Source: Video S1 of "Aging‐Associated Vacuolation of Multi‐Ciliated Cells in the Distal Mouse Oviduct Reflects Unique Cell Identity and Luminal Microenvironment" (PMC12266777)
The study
The authors examine how the mouse oviduct epithelium, which contains multi-ciliated cells and secretory cells, changes with age, comparing regions of the tube in young and old females.

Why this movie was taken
To record cilia on living tissue from the distal oviduct (infundibulum/ampulla) of a 13-month-old mouse; a companion movie shows a 2-month-old. The caption gives only the video number, so the match to the older animal rests on the text and is not fully certain. The infundibulum was cut off, sliced radially, sandwiched in warm medium between two coverslips and filmed within 30 min at 37°C with a 20× objective on a widefield microscope. Regions were tissue edges covered with multi-ciliated cells. Single greyscale panel; no fluorescent marker is mentioned for this imaging. Acquisition averaged about 400 frames per second, 2000 loops per recording; this file has 500 frames, and its playback timing relative to acquisition is not stated. No clock or scale bar is visible; strain is not stated for this movie.

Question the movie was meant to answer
What motion, if any, do the cilia at the tissue edge show, and at what frequency?

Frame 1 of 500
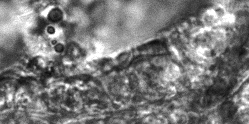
The edge of this oviduct slice is a folded epithelium whose multi-ciliated cells face the medium that now replaces luminal fluid. In the mammalian oviduct generally, each such cell carries a tuft of motile cilia anchored on basal bodies beneath the apical membrane. Axonemal dyneins burn ATP to slide the microtubule doublets past one another, and the axoneme converts that sliding into bending. Neighbouring cilia beating with aligned strokes can push both fluid and whatever touches their tips. In living mice, ciliary beating propels the cumulus–oocyte complex through close contact toward the fertilization site, against a luminal flow that runs toward the ovary [PMC13128679]; secretory cells contribute to that fluid. The experiment asks whether cilia from a 13-month-old female, probably the source here, still beat, and how fast.

Contrast comes only from refraction in unlabelled tissue. Granular cell bodies fill the fold, and a dark line over them probably marks the apical surface with its basal bodies. The smooth band between that line and the medium, thickest over the crest of the fold, is probably a dense layer of cilia seen side-on, too tightly packed to resolve singly. The epithelial edge looks continuous here, so the tissue seems structurally preserved, but one frame cannot show whether these cilia are beating, stalled or coordinated.

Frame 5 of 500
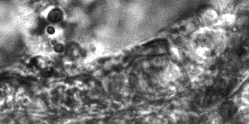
The cilia along this edge are moving, which strengthens the reading of the band as a ciliary layer and argues against a complete stall. On the slope beside the crest, a rounded, arched profile in the band breaks up and flattens over successive frames, while the granular cell bodies beneath and the round droplets nearby hold position. Tissue drift would have carried everything together, so the bending is probably driven locally by dynein in the axonemes.

Over the crest, the band keeps its squared outline but its dark interior thins, perhaps as cilia tilt together and change how they refract light. The two stretches change differently, consistent with cilia at different phases, though this does not yet show a travelling metachronal wave.

If these are consecutive frames at about 400 per second, only 10 ms has passed. Motile mammalian cilia typically take several times that per beat, so this is probably part of one stroke, and no frequency can be read yet.

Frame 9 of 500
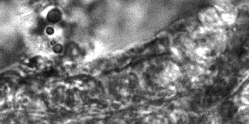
The ciliary layer keeps changing shape, and the change now spans both stretches. On the slope, the dark patches along the outer edge disperse into a smoother, greyer profile, while the line beneath sharpens until it runs almost unbroken under slope and crest. The line barely shifts as the layer above it rearranges, which supports reading it as the apical surface where the cilia are anchored. Over the crest, the dark cap narrows and the squared end softens, so those cilia are probably still bending through their stroke.

A rounded, pale-rimmed profile emerges just beyond the crest, perhaps ciliary tips swinging into view from neighbouring cells. The nearby droplets are now swept together away from the slope, the lowest by about a tenth of its diameter. The cell bodies stay put meanwhile, so tissue drift is not the cause; the cilia are probably pushing the droplets, through the medium or by contact.

The frame 5 configuration has not returned, so this interval shows continuing motion but no complete beat. Neither a frequency nor a wave direction can be read yet.

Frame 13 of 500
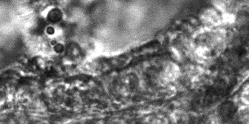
The cilia over the crest are probably swinging their distal parts back toward the slope. The squared end of their layer draws in down-slope, then its dark material gathers into a compact, rounded tip and spreads into a slim strip along the outer edge. A paler gap opens between this strip and the apical line, which stays in place. That pattern fits anchored cilia bending along their shafts, with dynein activity shifting within the axonemes, better than movement of the cell bodies. A ciliary wave passing along the edge could look similar.

Just beyond the crest, the pale-rimmed profile rises into an arch, then breaks into a beaded row. This supports it being ciliary, probably bundles separating as they bend. Because this stretch and the crest change shape differently, neighbouring cells are probably at different phases, but no wave direction is secure.

The frame 9 arrangement has not returned, so the beat period remains unmeasured. The droplets, however, swing back most of the way toward where they began. They are therefore being rocked rather than carried, as expected if the beating cilia push the medium or the droplets to and fro.

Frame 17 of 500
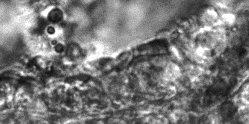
The cilia over the crest have probably reversed and swung back out, as expected if dynein activity switches sides in axonemes held at their bases. Their compact tip extends away from the slope first, then the layer thickens and darkens into a squared end. The apical line and the bright rod-shaped structure beside it barely move, so the cell bodies are not carrying this change.

On the slope, rounded profiles rise again slightly later, consistent with a phase lag between neighbouring patches. Beyond the crest, the beaded row blurs into a more even layer, so those bundles are also still rearranging.

The squared crest and arched slope resemble the opening configuration, the first hint of a complete beat. About 16 frames would mean roughly 25 Hz if these are consecutive at 400 per second, but proportionally less if the file skips frames. Further repeats are needed before calling this rhythmic.

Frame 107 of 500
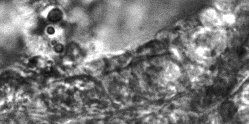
The cilia here are beating rhythmically, so the axonemes are probably still cycling their dyneins on a steady ATP supply. Starting with a nearly level edge on the slope, the ciliary layer breaks into two lobes with a notch between them, fills in, and levels again 15 frames later. Over the crest, the layer draws in, then extends to its squared end and holds it through several frames before loosening. Across this interval the slope cilia average about 15.7 frames per beat and the crest cilia about 14.9. That is roughly 25 and 27 Hz if the file keeps every frame at 400 per second, brisk beside the values below 25 Hz reported for mammalian oviducts [PMC4538602].

Slope and crest change out of step and need not be locked together, since their rates differ slightly. In mouse oviducts in vivo, neighbouring ciliary patches also beat at distinct frequencies [PMC4538602]. A metachronal direction is not secure.

The apical line and cell bodies keep their places, so the epithelium shows no obvious deterioration. The droplets rock to and fro about once per beat with almost no net displacement. Ciliary forces therefore reach them, probably through oscillating medium or direct contact, without carrying them along.

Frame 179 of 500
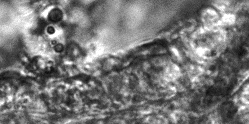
The cilia are still beating at essentially the same rates, so the axonemes show no sign of slowing over these few cycles. Their layer over the crest again returns to its squared profile after about 14–15 frames, near 27–28 Hz if the file retains every frame at 400 per second. The slope stretch averages slightly longer, about 15.4 frames per beat.

The cycle over the crest is uneven: the cilia hold the squared profile for roughly half of it, then draw in to a compact tip and extend again within about six frames. Motile cilia generally have unequal effective and recovery strokes, but this side-on view cannot assign these phases, and bending through the focal plane could hide motion during the hold.

The slope's notch shifts slightly toward the crest just before the crest draws in, hinting at a metachronal wave. However, a striped row of probable ciliary bundles beyond the crest also appears before the crest draws in, so direction remains uncertain. The apical line stays put. The droplets keep rocking with the beat, the lowest by about a tenth of its diameter, but gain no net displacement.

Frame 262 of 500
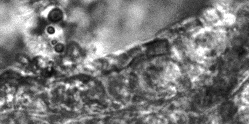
The cilia keep the same rhythm and stroke pattern, so the epithelium has not measurably changed. Slope and crest both return to nearly the same profile after 15 frames in this cycle, near 27 Hz if every frame was kept at 400 per second. Over the whole interval, though, the crest cilia run faster, at about 14.4 frames per beat against 15.9 on the slope. The squared hold over the crest and its brief draw-in recur, so the uneven cycle looks like a lasting property of this patch.

The slope now shows an ordered sequence. Dark ciliary material gathers on the lower slope, spreads toward the crest, and the notch moves ahead of it until the layers merge; the crest cilia draw in at about that moment. This resembles a wave passing from slope to crest, but neighbouring points along the ciliary edge show no consistent phase lag in that direction. Two patches at slightly different rates would meet in this order only some of the time, so coincidence could explain it. The row beyond the crest again stripes before the crest draws in, so no wave along the whole edge is established.

The apical line and cell bodies hold position, while the droplets rock with the beat without net transport.

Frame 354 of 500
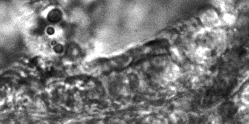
The cilia keep beating at essentially unchanged rates, so dynein cycling and ATP supply show no sign of failing in this short recording. Slope and crest both return to nearly the same profile after about 16 frames in this cycle, near 25 Hz if every frame was kept at 400 per second; over the interval the crest averages slightly under 15. The crest cilia keep their squared profile for more than half of this cycle, then briefly draw in and re-extend.

The slope-to-crest sequence does not repeat here: the ciliary layers merge while the crest is already squared, and the crest draws in later, as the slope layer breaks up. During rebuilding, the dark ciliary edge instead appears near the crest first and fills in down-slope over several frames. The order of events has therefore shifted, as expected when neighbouring patches beat at slightly different rates and slip in phase, and not when a fixed metachronal wave links them. Bending of the cilia themselves could also mimic a travelling edge.

The apical line and cell bodies remain in place, and the droplets rock without meaningful transport.

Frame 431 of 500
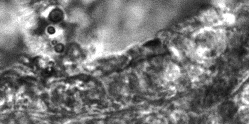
The cilia are still beating at the same rates late in the recording, so dynein cycling again shows no slowing. The compact dark tip over the crest recurs after about 15 frames, near 27 Hz if every frame was kept at 400 per second; the slope stays slightly slower, at about 15.6 frames per beat.

This cycle refines the crest stroke: the squared phase lasts roughly half the cycle or a little less, and it is not a true pause. The cilia rise to a peaked outline, then their layer gradually flattens and its pale interior darkens before they draw in over a couple of frames and re-extend. The axonemes therefore probably keep bending throughout, though which part is the effective stroke remains unassigned.

Beyond the crest, the ciliary layer swells into an arch while the crest is squared, then breaks into bundles just before the crest draws in. The order resembles some earlier cycles, but the phase between these two stretches has slipped by about a third of a beat since the start, so it is not a fixed offset. The apical line holds, and the droplets keep rocking with only slight net movement.

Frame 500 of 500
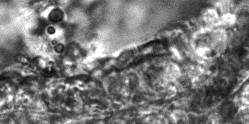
The cilia finish the recording still beating, with no sign of the dynein cycle slowing. The crest returns to its squared profile after about 15 frames, and roughly four cycles fit into the 60 frames between the last compact tip and its latest recurrence. The crest rate therefore stays near 27 Hz, provided the file keeps every frame at 400 per second; the slope, at about 15.6 frames per beat, runs nearer 26 Hz.

In this cycle the crest cilia draw in over a few frames, slim into a dark strip, re-extend within about two frames, and are still squared at the end. Beyond the crest, bundles separate before the draw-in, leave dark gaps during it, and merge into an arch as the crest re-extends. The slope is nearly level during the draw-in and regains its notch only several frames after the crest has re-extended. The main crest patch has gained more than one whole beat on the slope since the recording began, so these neighbours are not phase-locked and no single wave direction can be assigned to them.

The anchored apical line and the droplets, which rock with the beat but hardly travel, show local beating without visible transport. If this is the older female, her cilia can beat briskly here; one patch cannot establish an age effect or the oviduct's capacity to move eggs.

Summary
Multi-ciliated cells along this epithelial fold beat rhythmically throughout the recording, which lasts about 1.25 s if every frame was kept at 400 per second. Axonemal dyneins are known to power such bending by ATP-driven microtubule sliding, and aligned strokes push luminal fluid and the egg complex. Here the ciliary layer deforms while the apical line and cell bodies stay nearly fixed, so the motion belongs to anchored cilia.

Over the crest, cilia draw in to a compact tip (frame 13), re-extend, and stay squared for roughly half of each cycle of about 15 frames (frames 354 and 500 catch this phase). Slope cilia beat slightly slower, about 15.6 frames per cycle. The main crest patch gains more than one full beat on them by the end, so the two are not phase-locked.

Beyond the crest, cilia beat from start to finish, but at the kymograph line their regular streaks weaken around frames 90–130 and 280–360, then recover. Separated bundles accompany a squared crest at frame 354, whereas they are indistinct at frame 1. No consistent wave direction or net transport appears; nearby droplets only rock with the beat.

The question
The cilia show sustained, cyclic bending, so the movie answers the motion part clearly. Frames 1, 13 and 17 show the first cycle, and frames 107–500 show repeats. The frequency is answered partly. Most of the ciliary edge peaks between 0.060 and 0.072 cycles per frame, or 24–29 Hz if all frames were kept at 400 per second, with no slowing from start to finish. If these 500 frames instead sample all 2000 acquired frames evenly, the rate would be about 6 Hz. The movie cannot show an age effect: it is one patch, and its assignment to the 13-month-old is uncertain. The companion recording peaks lower, near 0.052 cycles per frame, about 21 Hz on the same assumption. If it is the younger animal, this pair gives no sign of slowing with age, but two patches prove nothing.

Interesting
1. Neighbouring patches beat at slightly different rates and slip in phase, and beating beyond the crest alternates between clear and weak streaks, with strong spells roughly 200 frames apart. Patches with distinct frequencies are also known in the mouse oviduct in vivo [PMC4538602]. I am confident of the slip, less of whether it causes the weak spells, since cilia may also move through focus. Local frequency and phase maps of the full recording, repeated at several focal depths, would test this.

2. Crest cilia draw in and re-extend quickly but remain squared for about half the cycle. This could reflect unequal effective and recovery strokes, or out-of-plane bending. I am fairly sure of the unequal timing in projection. Tracking sparsely labelled cilia in three dimensions, with beads for flow, would assign the strokes.

3. Droplets near the beating edge rock about once per beat, the lowest by about a tenth of its diameter, yet hardly travel. Ciliary forces clearly reach them, so they may be tethered, touched by cilia directly, or sitting where strokes are poorly aligned and forward and return pushes nearly cancel. I am confident of the rocking, but not of its cause. Free tracer beads and basal-foot orientation mapping would separate these possibilities.

